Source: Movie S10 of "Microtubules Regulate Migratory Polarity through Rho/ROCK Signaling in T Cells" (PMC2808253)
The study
The authors treat CCRF-CEM cells, a human acute T lymphoblastic leukaemia line, with drugs that act on microtubules or on the kinase ROCK, and film how the cells move and what shape they take on a surface coated with the integrin ligand ICAM-1.

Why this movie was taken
It shows cells given nocodazole alone (20 µM for 10 min before plating, and kept in the medium), a drug that depolymerizes microtubules. It belongs with two companion movies of cells given the ROCK inhibitor Y-27632, with or without nocodazole. All cells are stimulated with 1 nM of the chemokine CXCL12, at 37°C. Single panel, labelled "noco"; greyscale transmitted light (it looks like phase contrast, but the paper does not say), with no fluorescent marker. One frame every 15 s, 100 frames; the printed clock runs from 0 to 1485 s (about 25 min). No scale bar is visible.

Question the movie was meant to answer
When microtubules are depolymerized, how do CXCL12-stimulated T cells move over ICAM-1, what shapes and protrusions do they form, and how does their path behave over time?

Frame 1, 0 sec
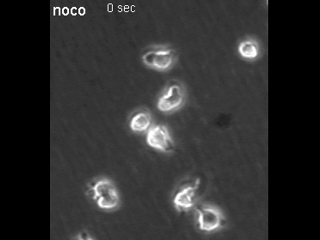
These are T lymphoblasts on ICAM-1, which they grip through the integrin LFA-1, while CXCL12 acts through CXCR4 to promote adhesion and motility. In an untreated migrating T cell, Rac-driven actin polymerization typically spreads a thin lamellipodium at the front, and RhoA, ROCK and myosin II contract the rear, or uropod, where the microtubule-organizing centre usually sits. Microtubules do more than scaffold: in other cells their loss frees the Rho activator GEF-H1, raising RhoA/ROCK activity and contractility. The movie asks whether cells without microtubules can keep one stable front and a straight path.

Nocodazole was added before plating, so this is already the drugged state, not a baseline. Most cells are compact and thick, with bright phase-like rims, and none shows a broad, flat lamellipodium. Several are nonetheless asymmetric: the uppermost central cell has a darker, rounded lobe beside its body, another is deeply indented, the lower-left cell bears small irregular knobs on one flank, and one lower cell extends a narrow stalk. The cell at upper right is nearly round. High cortical tension pushing out blebs could explain the lobes and knobs, but incomplete spreading could explain the roundness. Direction, and whether the stalk is a front or a trailing tail, cannot be read from one frame.

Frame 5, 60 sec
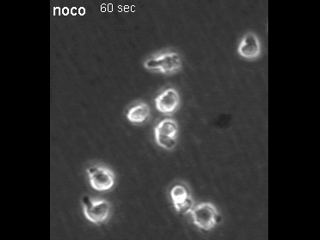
The cells are very active but hold no steady front: they keep pushing out narrow, rounded protrusions, often on a new side. The lower-left cell bunches into a compact body behind a cluster of dark knobs, then moves toward them, so here the knobs mark the leading side. The stalked cell's body shifts into the stalk's side within about 30 s, and by then a dark lobe already sits at its opposite pole, beside its neighbour. The stalk therefore looks more like an early protrusion than a trailing tail. The round upper-right cell darkens and develops a lobe in the last 30 s, whereas the uppermost cell keeps its lobe throughout.

Rounded knobs with a compact, tense body fit pressure-driven blebbing under high RhoA/ROCK–myosin contractility, probably raised by microtubule loss, but neither actin nor myosin is labelled. A cell entering from below, its dark knob leading, travels more than its own diameter in the last 15 s, so weak attachment or flow may contribute there.

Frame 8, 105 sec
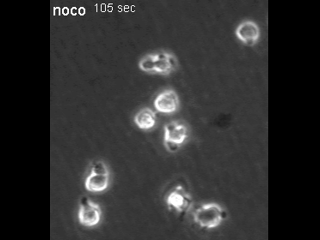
Cells advance in short cycles: a rounded lobe swells, the body sometimes squeezes into it, and a new lobe then appears elsewhere. The upper-right cell moves upward, toward its dark lobe, by roughly half a diameter, then rounds up and buds a small knob at the opposite, trailing pole. The uppermost cell also creeps toward its lobe, pinched at the waist. In the upper of the two lower-left cells, knobs merge into one broad lobe separated from the body by a narrow neck, but the body has not followed. The formerly stalked cell shifts toward its newest lobe, then contracts into a bright, thick body with thin, retraction-fibre-like processes, suggesting loosened adhesion.

Probably, cortical contraction drives cytoplasm through these necks without a stable polarity cue to keep the next lobe in place. Not all knobs produce movement: the lowest left cell keeps its dark knob for 45 s while its body drifts slightly away, so a knob alone does not define a front.

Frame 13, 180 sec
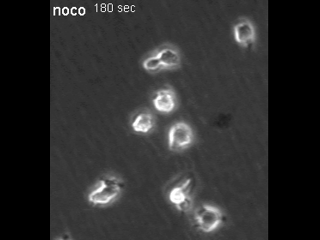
Protrusion and movement are now clearly uncoupled. The lowest left cell gives the clearest case: it crawls more than a body length in about a minute and leaves the field with its knob trailing, so there the knob behaves like a rear remnant or uropod. Its neighbours do not move with it, which argues against bulk flow. The cell above it never fills its broad lobe; the lobe collapses within 30 s to thin processes, and the body elongates, with new knobs clustering toward one end.

The formerly stalked cell flattens, rounds, buds and finally pushes out a thin, straight process, yet barely leaves its spot. In the middle trio, one cell reabsorbs its lobe and becomes rounder. The uppermost cell tightens its waist into a dumbbell and shifts slightly toward its larger end.

Contraction probably keeps reshaping these cells, while net travel depends on whether adhesion and polarity happen to align, which phase-like contrast cannot show.

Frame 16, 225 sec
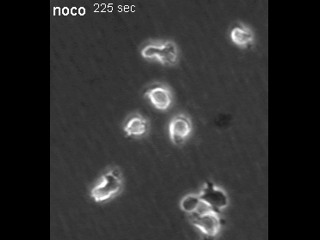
The formerly stalked cell makes the largest change, switching from a compact ball to a two-ended stretch. Within 15 s its body elongates on the side where the thin process had pointed, with a dark lobe at each pole. Over the next 30 s the far lobe swells into the larger compartment and buds knobs, while the near lobe also grows, joined by a narrow bridge against its indented neighbour. This cell has now left its spot, so the thin process may have led the move. Cytoplasm is probably being squeezed through a contractile constriction into both ends, with neither pole suppressing the other, as expected if polarity is poorly stabilised.

Constriction is also reversible: the uppermost cell's waist widens, its larger end becomes knobby, and it drifts sideways to its long axis. In the lower-left cell a rounded bleb extends at the knobbed pole and the body follows slightly. The right-hand cell of the trio does the opposite, shifting away from its new dark lobe.

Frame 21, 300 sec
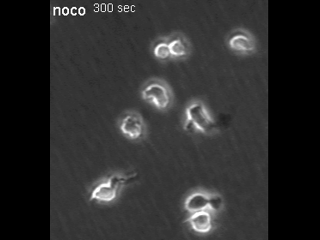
The cells keep changing which end dominates, and the formerly stalked cell now reverses. Its far lobe stays the larger until about 285 s, then shrinks within 15 s as the near lobe swells across a pinched bridge. Cytoplasm has probably been squeezed back, as expected if neither end is stably specified as the front. The uppermost cell's waist tightens, loosens and tightens again into two round compartments as it creeps toward its knobbed end. That reversibility argues against cytokinesis and fits fluctuating cortical contraction.

The right-hand trio cell is the best mover. It flattens within 15 s, stretches into a three-cornered shape, then travels about one diameter with its lobe trailing, so that lobe is its rear. Flattening probably reflects better LFA-1 grip.

In contrast, the lower-left cell extends its knobbed pole into a thin, beaded process nearly a body length long, yet its body stays put. Its left trio neighbour merely roughens in place, and the upper one bends into a crescent.

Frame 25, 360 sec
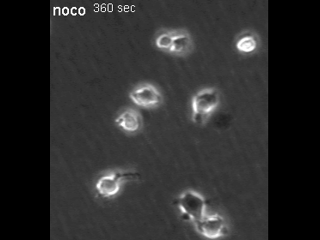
Some cells now keep one polarity for a minute or more, so losing microtubules has not abolished polarity here, only made it unreliable. The right-hand trio cell continues away from its trailing lobe by nearly a body width. Its advancing end extends first, the body then rounds behind it, and two rear lobes reduce to one, consistent with front extension followed by rear contraction. The upper trio cell opens from a crescent into a spindle and shifts by about a third of its length toward its knobbed end.

The formerly stalked cell completes its reversal: the far lobe drains to a knob and then a thin remnant. Its single body flattens into an angular shape with knobs on several sides, while its neighbour pulls partly away, so resolving two ends has not yielded one front.

The lower-left cell withdraws its opposite tail and shifts slightly toward its persistent thin process, whose tip barely moves; the process may be an anchored tether. The uppermost cell's waist opens and recloses, whereas the upper-right cell contracts into a bright ball, probably losing adhesion.

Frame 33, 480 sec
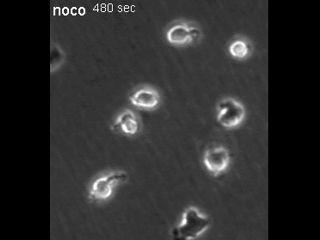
Losing microtubules has not removed the capacity for fast crawling. After the lower pair separates by 405 s, the neighbour travels about one and a half diameters in 75 s, with irregular knobs and thin projections mostly on its leading side, then rounds up. The formerly stalked cell flattens and moves the opposite way toward its knobbed end, which argues against flow.

The right-hand trio cell's polarity proves short-lived. It stretches into a two-ended arch, then a triangle, and gathers into a round body about a diameter from its start, having veered onto a new course. Probably two fronts competed until one won.

In the uppermost cell, the knobbed end shrinks to a lobe as the other compartment swells, yet the whole cell creeps toward the knobs, so compartment size does not set direction. The lower-left process swells at its tip, thins again and shortens while the body backs away slightly, weakening my anchored-tether reading. The upper-right ball flattens, then rounds again, so its rounding was reversible and need not mean detachment.

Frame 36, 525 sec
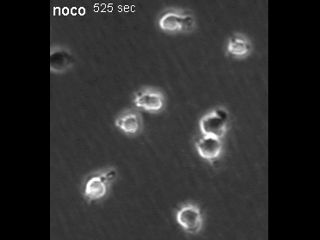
In several cells the body now moves away from its dark lobe, so the lobes more often behave as rears than as fronts. The right-hand trio cell shows how this arises: by 495 s a second end pushes toward the lower cell, by 510 s the body is a flat, bent bridge, and by 525 s it has gathered about a diameter away, leaving its former end as a compact lobe. The lower pair's fast neighbour approaches with a roughened leading edge, dragging a narrow tail and knob, until the two touch.

The lower-left cell backs further off and its shortened process follows, suggesting a trailing tail. The uppermost cell, which crept toward its lobe earlier, now moves obliquely away from it.

The formerly stalked cell briefly enlarges a lobe at its leading pole, then collapses into a thick ball within 15 s and stops advancing. Contraction outrunning adhesion probably explains this, so high contractility may retract a tail or abort a front, depending on which end holds.

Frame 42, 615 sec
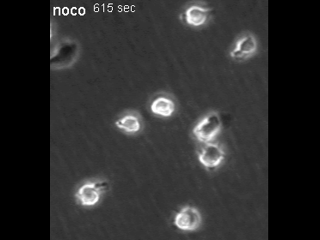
A lobe can become the new cell body, so the dark lobes are interchangeable compartments rather than fixed rears. In the uppermost cell, the lobe swells by 555 s while the old body shrinks to a small remnant, carrying the cell body more than one diameter and reversing its brief move away from this lobe. The upper-right cell does the same on a smaller scale, stretching and then gathering at its new end with knobs behind. Contraction probably squeezes cytoplasm through the neck while the receiving end holds.

The lower-left cell tows its process along about half a diameter, supporting the trailing-tail reading. The upper trio cell moves away from its knobs, absorbs them and rounds up.

The fast neighbour draws back after touching the right-hand trio cell, toward its former tail. Contact might trigger this, but these cells also reverse unprompted. The formerly stalked cell only reshapes in place, whereas a dark, probably flatter cell advances from the left edge on a narrow tail.

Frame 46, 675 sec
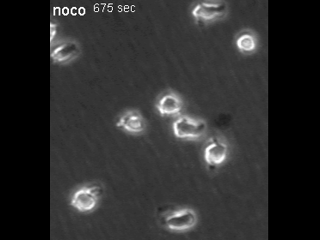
The cells still alternate between stretching and gathering, and here extension clearly comes first. The upper cell of the touching pair pushes out a second dark end by 630 s, stretches sideways into a spindle, then draws its body after that end, moving almost a diameter to the upper trio cell's margin. Its other pole becomes the trailing lobe, so front extension and rear contraction still work without microtubules. A thin link to the cell below is gone by 675 s, and that cell rounds up, keeping a knob.

The uppermost cell's thin process also predicts its path: the body flattens along it and moves that way, leaving a knob behind. The formerly stalked cell swells a lobe within 30 s, but its body follows only slightly. The upper-right cell contracts abruptly into a ball after 645 s, while the left-edge cell stalls and thickens, probably reflecting contraction outweighing adhesion.

The lower-left cell continues slowly away from its shortened process, further supporting a trailing tail.

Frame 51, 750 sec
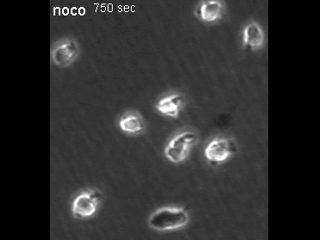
The cells can still turn and spread without microtubules, but most fronts last only tens of seconds. The cell that had just reached the upper trio cell compacts by 690 s, then pushes out a dark end roughly at right angles by 705 s. Its body bends into that end and gathers there by 750 s, nearly a diameter away, with its old trailing lobe still at the rear. The rear therefore outlasted the front. Contact may have triggered the turn, but unprompted turns were common earlier.

The formerly stalked cell's lobe now proves to be a real front. The lobe widens into a flat, uneven leading edge by 720–735 s, the body flattens into it and advances, then its outline smooths, leaving a thin tail. Probably actin-driven spreading with firmer adhesion briefly outweighs contraction.

The upper-right ball stays contracted until 720 s, then flattens and moves off with a knob behind. The upper trio cell instead contracts sharply and sprouts projections in place.

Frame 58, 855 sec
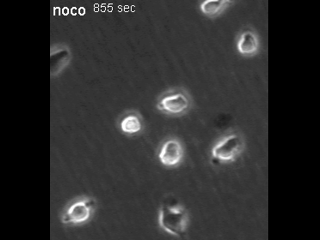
The cells still assemble and retract protrusions without microtubules. The upper trio cell shows a full cycle: from a ball at 765 s it extends a slender process by 810 s, fills it by 825–840 s and gathers toward it, leaving a small rear knob. Yet it gains less than a fifth of its length. Cytoplasm probably flows into a process that adheres well enough to resist contraction.

Its right-hand neighbour flattens and advances behind an uneven edge while its rear knob hardly moves, so one axis lasts over a minute. In contrast, the formerly stalked cell withdraws its smooth leading end by 780 s, then sprouts dark lobes on another flank at 840–855 s. The upper-right cell shifts back toward the knob it had been trailing.

The cell below the upper trio cell absorbs its trailing lobe by 840 s, so that rear was not permanent either. The left-edge cell, stalled earlier, flattens and crawls partly out of view, while the left trio cell stays round in place.

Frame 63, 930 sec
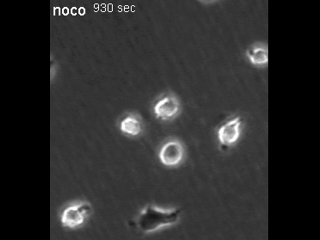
Microtubule-free cells can settle a contest between two protrusions within about a minute, as the formerly stalked cell shows. Its dark lobe lengthens until 885 s, when a second one appears on an adjacent flank; by 915 s the first has been drawn in and the flat body elongates toward the second, leaving a narrow tail opposite. It has moved about half a body length. Probably the better-adhering protrusion held while contraction emptied its rival.

The upper trio cell's right-hand neighbour keeps its axis for another minute but works in phases: its broad edge swings upward, the body narrows and brightens, and a pointed process replaces the edge. Its rear knob now follows, so it is towed rather than anchored.

The upper trio cell reverses, absorbing its rear knob and giving back all of its small gain. The lower-left cell likewise absorbs one of its two opposed knobs and shifts that way, while the other becomes a hooked lobe behind. The lower trio cell rounds smoothly in place, now without lobes and without travel.

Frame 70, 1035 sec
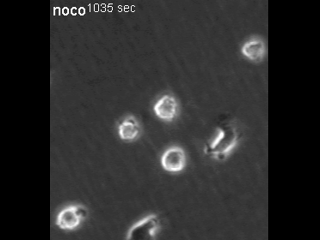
Without microtubules these cells can still crawl as well-polarised cells, and the flattest now shows it best. The formerly stalked cell keeps the front it selected: a broad leading end spreads by 945–960 s, the body pours toward it, and the narrow tail shortens behind until the cell is partly out of view. Probably its firmer adhesion turns rear contraction into forward travel.

The upper trio cell's right-hand neighbour instead reverses after minutes on one axis. It withdraws its pointed process by 960 s and shifts toward its rear knob, so the knob it had been towing ends up on the advancing side. At 1005 s a new point appears on the flank beside the knob, and by 1035 s the body has flattened broadly with several projections, so the new front is undecided.

The lower-left cell, though compact, creeps on along its old axis with its hooked lobe rounding up behind. The lower trio cell drifts about a quarter diameter without visible lobes, so lobes are not required for small displacements, though passive slip is possible.

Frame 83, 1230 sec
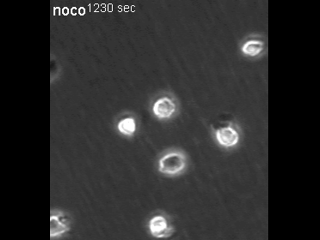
Without microtubules these cells still crawl, but they now often cancel their gains by reversing. The upper trio cell's right-hand neighbour resolves its undecided front by 1065–1095 s, elongating and moving more than a diameter with a dark knob behind. It then backs toward that knob, balls up by 1170 s, restretches, and rounds again near its starting point. The upper-right cell likewise goes partly out of view and returns.

The formerly stalked cell's firm polarity also fails: instead of continuing out of view, it draws back, roughens, and contracts by 1170 s into a bright ball with shifting lobes. Probably myosin contraction pulls the front loose before adhesion consolidates, though contractility is not measured here.

The lower trio cell stretches a tapered end by 1095 s and retracts it by 1140 s without net travel, while the left trio cell tightens in place. Only the lower-left cell keeps its axis, its hooked lobe trailing for minutes, so unstable polarity is common but not universal.

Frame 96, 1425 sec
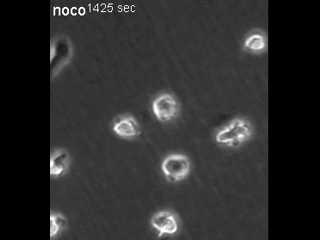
These microtubule-free cells still protrude vigorously, but mostly in place. A dark, probably flatter cell re-enters at the left edge, probably the one that left there earlier. It advances in stops and starts, with small pull-backs at about 1350 and 1410 s, and nets only about half a diameter behind a rounded front; its tapering rear comes into view late. Flatness alone therefore does not ensure steady crawling. Below it, another cell enters, a dark process pointing into the field.

The upper trio cell's right-hand neighbour again cancels its gain. It extends toward its upper right by 1290 s, tapers into a narrow process by 1320 s and draws partly after it, then blunts, sprouts knobs on several sides and stretches back. The dark patch beside it is no lobe: it has lain at the same spot since the first frame, so it is material on the surface that this cell did not leave behind.

The lower trio cell puts out a point, then a two-cornered edge on another flank by 1395 s, and rounds up. The left trio cell relaxes from its tight ball and grows knobs, so its quiescence was reversible.

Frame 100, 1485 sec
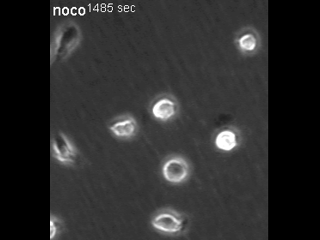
Contraction gathers some of these microtubule-free cells at the end while others stretch, so the population stays out of step. The upper trio cell's right-hand neighbour shows the contracting sequence: its stretched body gathers into the smoother end by 1455 s, leaving the knobbed end as a small dark lobe, then draws that in and is a bright ball by 1485 s. The upper-right cell also shrinks to a small, bright, rounded body. The upper trio cell tightens slightly and the lower one loses its knobs, both nearly in place, whereas the left trio cell stretches and keeps a pointed end.

Protrusion sites still change quickly. The bottom cell withdraws a thin process by 1455 s and forms a new one on another flank by 1470 s, which becomes a dark lobe. The flat left-edge cell keeps its axis, advancing rather more than half a diameter.

Over 25 minutes, these cells without microtubules kept protrusion, contraction and short crawls, but fronts were mostly brief and paths often self-cancelling. Excess RhoA/ROCK contractility is a likely cause, but this movie alone, without an untreated or ROCK-inhibited comparison, cannot prove it.

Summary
T cells crawl by linking a protruding, adhering front to a contracting rear; without microtubules, these cells kept both activities but rarely held them in register. At 0 s most were compact, with lobes or knobs and no broad lamellipodium. By 60–225 s lobes swelled, emptied or moved to new flanks, and the formerly stalked cell stretched into two competing ends, then reversed dominance by about 300 s. Fast crawling remained possible: its neighbour travelled about one and a half diameters at 405–480 s. In the uppermost cell, a lobe became the new body by 615 s. The formerly stalked cell flattened and held one front from about 915 to 1035 s, then balled up by 1170 s. Late on, several cells cancelled their gains; at 1485 s some were contracted and others stretched. Probably, excess RhoA/ROCK–myosin contractility drives cytoplasm through narrow necks and pulls fronts loose. In dendritic cells confined to straight channels, nocodazole likewise spared most of the speed but caused frequent reversals, which ROCK inhibition corrected (PMC7265309).

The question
Partly answered. Microtubule-depleted cells move over ICAM-1 in short stretch-and-gather cycles. They are mostly compact, with rounded lobes, knobs and thin processes (0, 225, 615 s); broad, flat leading ends are occasional and usually brief (720–735, 945–960 s). Paths turn and often double back: the upper-right cell (0–1485 s) and the upper trio cell's right-hand neighbour (825–1485 s) each kept less than a tenth of their path as net travel. Persistence is not lost altogether, since the lower-left cell kept about nine tenths (390–1035 s). In the study's untreated movie, some cells hold a broad, ruffled front and tapered rear for minutes, though others stay round; with nocodazole plus Y-27632, some draw out long thin tails. These fit a role for microtubules and ROCK in shape, but so few cells, filmed under partly different imaging, cannot show how large the effect is. This movie alone cannot show that ROCK causes the behaviour.

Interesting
The most persistent crawler was not flat: the compact lower-left cell kept one trailing process, later a hooked lobe, for over 10 min, whereas the flat formerly stalked cell swapped ends at 225–300 s and the flat left-edge cell advanced in stops and starts (1260–1425 s). A long-lived rear may preserve polarity better than spreading does. Sure of the lower-left path; unsure of the cause, from one cell. Test by cutting off the tail by laser, or labelling myosin and ezrin to ask whether it is a true uropod.

Body and lobe can exchange roles through a narrow neck (uppermost cell, 555–615 s; formerly stalked cell, 225–300 s). Front and rear may be set by which compartment holds, rather than by fixed identity. Sure of the shape change, unsure of the mechanism. Test with labelled myosin, F-actin and nucleus.

Some cells back toward their own trailing knob (upper trio cell's right-hand neighbour, 960 s and after 1095 s; upper-right cell by 855 s). A surviving rear adhesion could bias reversal, or chance could explain it. Low confidence. Test by labelling LFA-1, comparing reversal angles with random turning, and photo-ablating the knob.

